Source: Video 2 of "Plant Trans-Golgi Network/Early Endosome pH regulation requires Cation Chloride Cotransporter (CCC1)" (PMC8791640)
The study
The authors work with Arabidopsis thaliana, which has a single CCC1 gene, and with ccc1 knockout plants. They ask where in the cell this ion transporter sits and what it does there, using fluorescent protein fusions, drug treatments and sensors.

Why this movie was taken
It is part of the basic description of where the tagged protein is found in a native cell type. The plant stably expresses CCC1 with GFP at its N-terminus, driven by the EXP7 promoter, which is active in root-hair-forming epidermal cells (trichoblasts). The line was made for the ccc1 knockout background, but the caption does not state the genotype of this plant. One root epidermal cell is filmed by confocal microscopy in a focal plane just below the plasma membrane. Single panel, greyscale; the bright signal is GFP-CCC1. No treatment is mentioned. The printed clock runs from 0 to 58 s, about 2 s per distinct frame. Scale bar 10 µm.

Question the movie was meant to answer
How is the GFP-CCC1 signal distributed in this cell, and does that distribution change over time, and if so how?

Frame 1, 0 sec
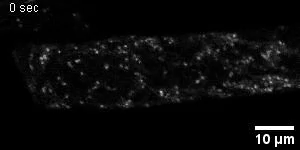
This root epidermal cell is a trichoblast, the root-hair-forming type, in which the EXP7 promoter drives GFP-CCC1. In such cells a large central vacuole normally presses the cytoplasm into a thin cortical layer and strands, where ER, Golgi stacks, trans-Golgi network/early endosomes (TGN/EE) and other endosomes travel, mostly by myosin on actin. CCC1 belongs to a family that moves chloride together with sodium and/or potassium, so the membrane it occupies decides which compartment's ions it can adjust: the whole cell's at the plasma membrane, or an organelle lumen's inside.

At the start, the cell holds most of its detectable GFP-CCC1 in many separate bodies of about a micrometre or less, with weaker, partly mesh-like signal between them. The bodies gather into patches and a dense band along one flank toward the far end, probably where cortical cytoplasm is thicker; the dark gaps are probably vacuole. No continuous bright outline marks the cell edge, although a plane beneath the plasma membrane is a weak test of that location. Size and number fit TGN/EE, Golgi or other endosomes, but without a second marker the identity stays open. The coming minute will test whether these bodies are anchored or carried through the cytoplasm.

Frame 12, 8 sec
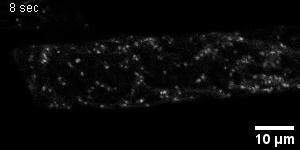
The cell keeps some GFP-CCC1 bodies nearly in place while others travel through the cortical cytoplasm, so the label is neither wholly anchored nor swept along in one stream. Several isolated bodies in the broad end barely shift over 8 s. By contrast, a bright one on the upper flank advances about 2 µm toward the far end, or roughly 0.25 µm/s. On the opposite flank, a body stands clear of its cluster by 4 s and covers nearly 3 µm in the next 4 s, speeding up from about 0.6 to 0.8 µm/s. Near the far end, a compact patch loosens and its members rearrange, while the dense flank band persists.

Unequal speeds among neighbours argue against drift of the whole root. In other plant cells, Golgi and TGN/EE alternate pauses with myosin-driven runs on actin; that probably applies here, although actin is not labelled and organelles running faster than the sampling could be missed. The overall pattern remains mostly punctate, with no evident transfer to the cell edge.

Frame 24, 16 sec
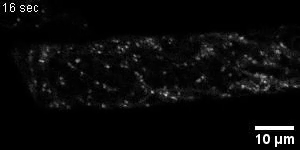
One GFP-CCC1 body now shows the run-and-pause behaviour suggested earlier. The body that had just left its cluster on the lower flank continues diagonally inward at about 0.8-0.9 µm/s until 12 s, then stays put through 16 s. It stops where a curved file of slower bodies meets the denser flank cluster, with faint signal tracing part of its route. A directed run followed by an abrupt halt fits myosin transport on an actin track better than diffusion. The bright body on the upper flank also barely moves now, while many bodies in the broad end still hold position.

Toward the far end, the cytoplasm itself probably reshapes. A compact patch draws out into a short row of bodies, and the dense band loosens into oblique strands around dark gaps, probably vacuole. The weaker signal between the bodies could be ER, smaller vesicles or blurred organelles. GFP-CCC1 is thus redistributed locally, while remaining predominantly punctate.

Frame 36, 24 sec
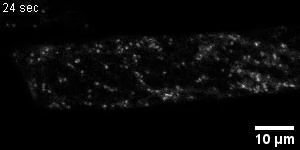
The cell's GFP-CCC1 bodies can resume directed travel after a pause. The bright body on the upper flank, nearly still until about 18 s, then moves about 4 µm toward the far end by 24 s, at roughly 0.4-0.8 µm/s. It follows the flank and keeps its direction, which again fits transport along actin better than diffusion, although bulk cytoplasmic flow could contribute. The runner that halted on the opposite flank stays put until 22 s, then probably moves on about 1 µm into the flank cluster by 24 s. Meanwhile, a bright body in the lower flank band holds its place throughout, as do many in the broad end, so any such flow is not carrying everything along.

The curved file leading to that halt site persists, suggesting a stable cytoplasmic strand or track. In contrast, cytoplasm near the far end keeps remodelling: bodies accumulate at the inner end of the dark gap, probably as a strand shifts over the vacuole. Rearrangement remains local, and no GFP-CCC1 outline builds at the cell edge.

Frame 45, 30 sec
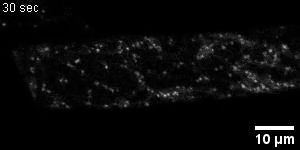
The cell keeps moving selected GFP-CCC1 bodies while others stay held, and a runner now changes direction. The bright body from the upper flank covers about 4 µm more in 6 s (roughly 0.5-0.9 µm/s, fastest between 26 and 28 s), bending inward to a loose cluster near the far end. A bright neighbour only a few micrometres ahead barely moves, as does the body held in the lower flank band. A curved route past a stationary neighbour argues against a broad stream and suggests a bent actin track or strand, but a narrow stream could do the same: in Nicotiana, organelles are proposed to drift in thin streams along actin bundles while others sit still [PMC4591342].

On the lower flank, the compact cluster spreads into a row, mainly between 26 and 28 s, while an upper-side patch tightens into an oval cluster. Clustering therefore looks reversible. At the opposite, broad end, the patch of bodies near the end wall has been thinning and holds little more than half its starting signal. Mid-cell signal has hardly fallen, so bleaching alone is unlikely; the bodies have dispersed or left focus. No label gathers at the cell edge.

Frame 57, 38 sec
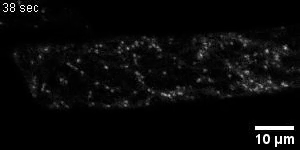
The cell carries GFP-CCC1 bodies in both directions along its length. One mid-cell body travels about 3 µm toward the broad end, opposite to the earlier upper-flank runner, at roughly 0.2-0.6 µm/s, while a body a few micrometres away holds position. Opposite travel weighs against a single bulk stream and fits transport on actin tracks of differing polarity. A bright body in the loose far-end cluster, probably that earlier runner, now slips back only about 1 µm in 8 s, so its run has ended.

The oval upper-side cluster opens by 34 s, and its members spread along the nearby flank, further evidence that clustering is reversible. Toward the far end, the oblique strands close into a broader, meshy patch, probably as cytoplasm shifts over the vacuole. In the broad end, a thin line about 4 µm long becomes clearer among held bodies; it could be a tubule or a file of small vesicles. GFP-CCC1 otherwise stays punctate, with no continuous edge outline.

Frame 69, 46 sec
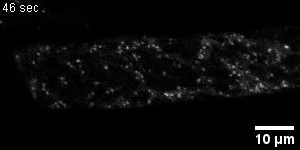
The cell now shows two-way GFP-CCC1 traffic within one small region near the far end. One body leaves the dense lower-flank patch and travels about 3 µm toward the broad end, starting at about 0.6 µm/s and then slowing. Within a few micrometres, another crosses the dark gap obliquely toward the lower flank and far end, covering about 2.5 µm and moving fastest between 42 and 44 s. Passing in opposite senses this closely rules out one shared stream and favours separate tracks, probably actin, whether motors pull the bodies or narrow opposing streams carry them. The earlier upper-flank runner shifts only about 1 µm, so it appears loosely held.

A faint, nearly continuous strand about 7 µm long brightens across a dark gap in mid-cell between 38 and 42 s and remains, probably a cytoplasmic strand moving into focus or forming over the vacuole, with ER or small vesicles in it. In the broad end, one body separates from the thin line by 40 s and creeps past held neighbours, while the elongated pair behind it stays. That fits a passing file, or a short tubule that broke. Many neighbours and the curved file hold position, and the signal stays punctate with no continuous edge outline.

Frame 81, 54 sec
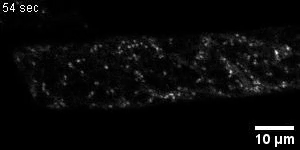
The cell now shows mainly short moves and local gathering of GFP-CCC1 bodies, with no clear long run. In the oblique far-end strand, neighbouring bodies draw together by 50 s into one brighter body that then stays put; the signal summed over that small area hardly rises, so label already there has concentrated. The bright body in the loose far-end cluster, probably the earlier upper-flank runner, moves just over 1 µm toward the far end by 48 s, brightens as it meets neighbouring signal by 50 s, then nearly stops and looks elongated by 54 s, again without a rise in summed signal. Both could be fusion or close docking, but bodies overlapping below the resolution would look the same.

At 50 s, a faint thread about 2-3 µm long extends from the strand's inner end, then breaks up, like the earlier broad-end line: probably a short tubule or a file of vesicles. The strand itself persists, with weak mesh-like signal, possibly ER, and so does the fainter strand across mid-cell. Many broad-end bodies remain held, and no continuous GFP-CCC1 outline appears at the cell edge.

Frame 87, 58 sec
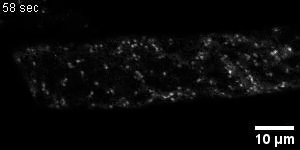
The cell ends the minute still rearranging its GFP-CCC1 bodies locally, and the apparent joining in the far-end cluster does not last. The elongated body branches at 56 s, then resolves by 58 s into a bright adjacent pair and a dimmer body, favouring brief docking, tubule exchange or overlap over complete fusion. Along the oblique strand, bodies near the lower flank line up, and one appears to move about 1.5 µm toward the strand's inner end (about 0.4 µm/s), probably on actin. The strand's brightest body stays put. In the dim outer margin of the far-end upper flank, a spot barely visible at 56 s becomes bright at 58 s. Fainter bodies lay there earlier in the minute, so it may have entered focus or arrived quickly, and it could belong to an adjoining cell.

Many bodies in the middle of the broad half and the curved file remain near their earlier places, but the patch by the end wall has lost most of its signal. Over 58 s, GFP-CCC1 thus stays on mobile and held endomembrane-like bodies without building a continuous edge outline. TGN/EE is a good candidate, and later work describes this fusion in trichoblasts as showing the TGN/EE pattern [PMC12363952], but this movie has no second marker.

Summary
This trichoblast keeps most of its visible GFP-CCC1 on separate, endomembrane-like bodies in the thin cytoplasm that probably surrounds a large vacuole. A cation chloride cotransporter placed there could adjust ions inside organelles, although the movie does not measure ions. The cell holds some bodies in place and carries others. One runner crosses inward at about 0.8 µm/s until 12 s, then halts. Another, on the upper flank, pauses until about 18 s, runs to 24 s, and bends past a stationary neighbour by 30 s. Bodies travel in opposite directions by 38 s and pass within a few micrometres of each other by 46 s. Such stop-and-go traffic fits movement along actin, which is not labelled here. Motors may pull the bodies directly, or narrow myosin-driven streams may carry them, as proposed for Golgi and vesicles moving at similar speeds in Nicotiana [PMC4591342]. Clusters form and disperse: an oval one is tight at 30 s and open by 34 s. Far-end cytoplasm reshapes into an oblique strand by 46 s, and a fainter strand brightens across mid-cell between 38 and 42 s and stays. Many bodies in the middle of the broad half keep their places through 58 s, while the patch by the end wall fades to about a third.

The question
The cell distributes GFP-CCC1 mainly in bodies of about a micrometre or less, with weaker, partly mesh-like signal between them. This type of pattern persists from 0 to 58 s, with about 165-195 detectable bodies throughout. What changes is where individual bodies sit: compare 0, 16, 30, 46 and 58 s, especially toward the far end. The movie answers the question clearly for a punctate, mobile distribution, but only partly for location. It cannot name the organelle (TGN/EE, Golgi or another endosome) without a second marker; later work describes GFP-CCC1 in trichoblasts as showing the punctate TGN/EE pattern [PMC12363952]. The absence of a continuous edge outline argues against a strong plasma membrane pool in this plane, but does not exclude a weak one.

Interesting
1. The cell holds many bodies in the middle of the broad half for a minute, while those toward the far end run and regroup. Tethering to ER or cortex, regional actin differences, or streams that pass only through the far end could explain it. The contrast is fairly secure in this one cell, although it is not a simple gradient, because bodies by the broad end wall also turn over or leave focus; the cause is a guess. Tracking many cells with actin and ER markers, with and without latrunculin B, would test it.

2. Bodies form thin threads (38 and 50 s) and cluster reversibly. Two gatherings by 50 s concentrate label already nearby, and one of these joined forms resolves by 58 s. They may exchange membrane through tubules or brief docking; confidence is low, since overlap or passing files could look alike. Faster super-resolution imaging and photoconversion of single bodies would distinguish these.

3. Weak mesh-like signal persists between the bodies and fills the faint mid-cell strand. It could be an ER pool, perhaps newly made protein, or unresolved vesicles; confidence is low. An ER marker, cycloheximide, and expression from the native CCC1 promoter would test this.

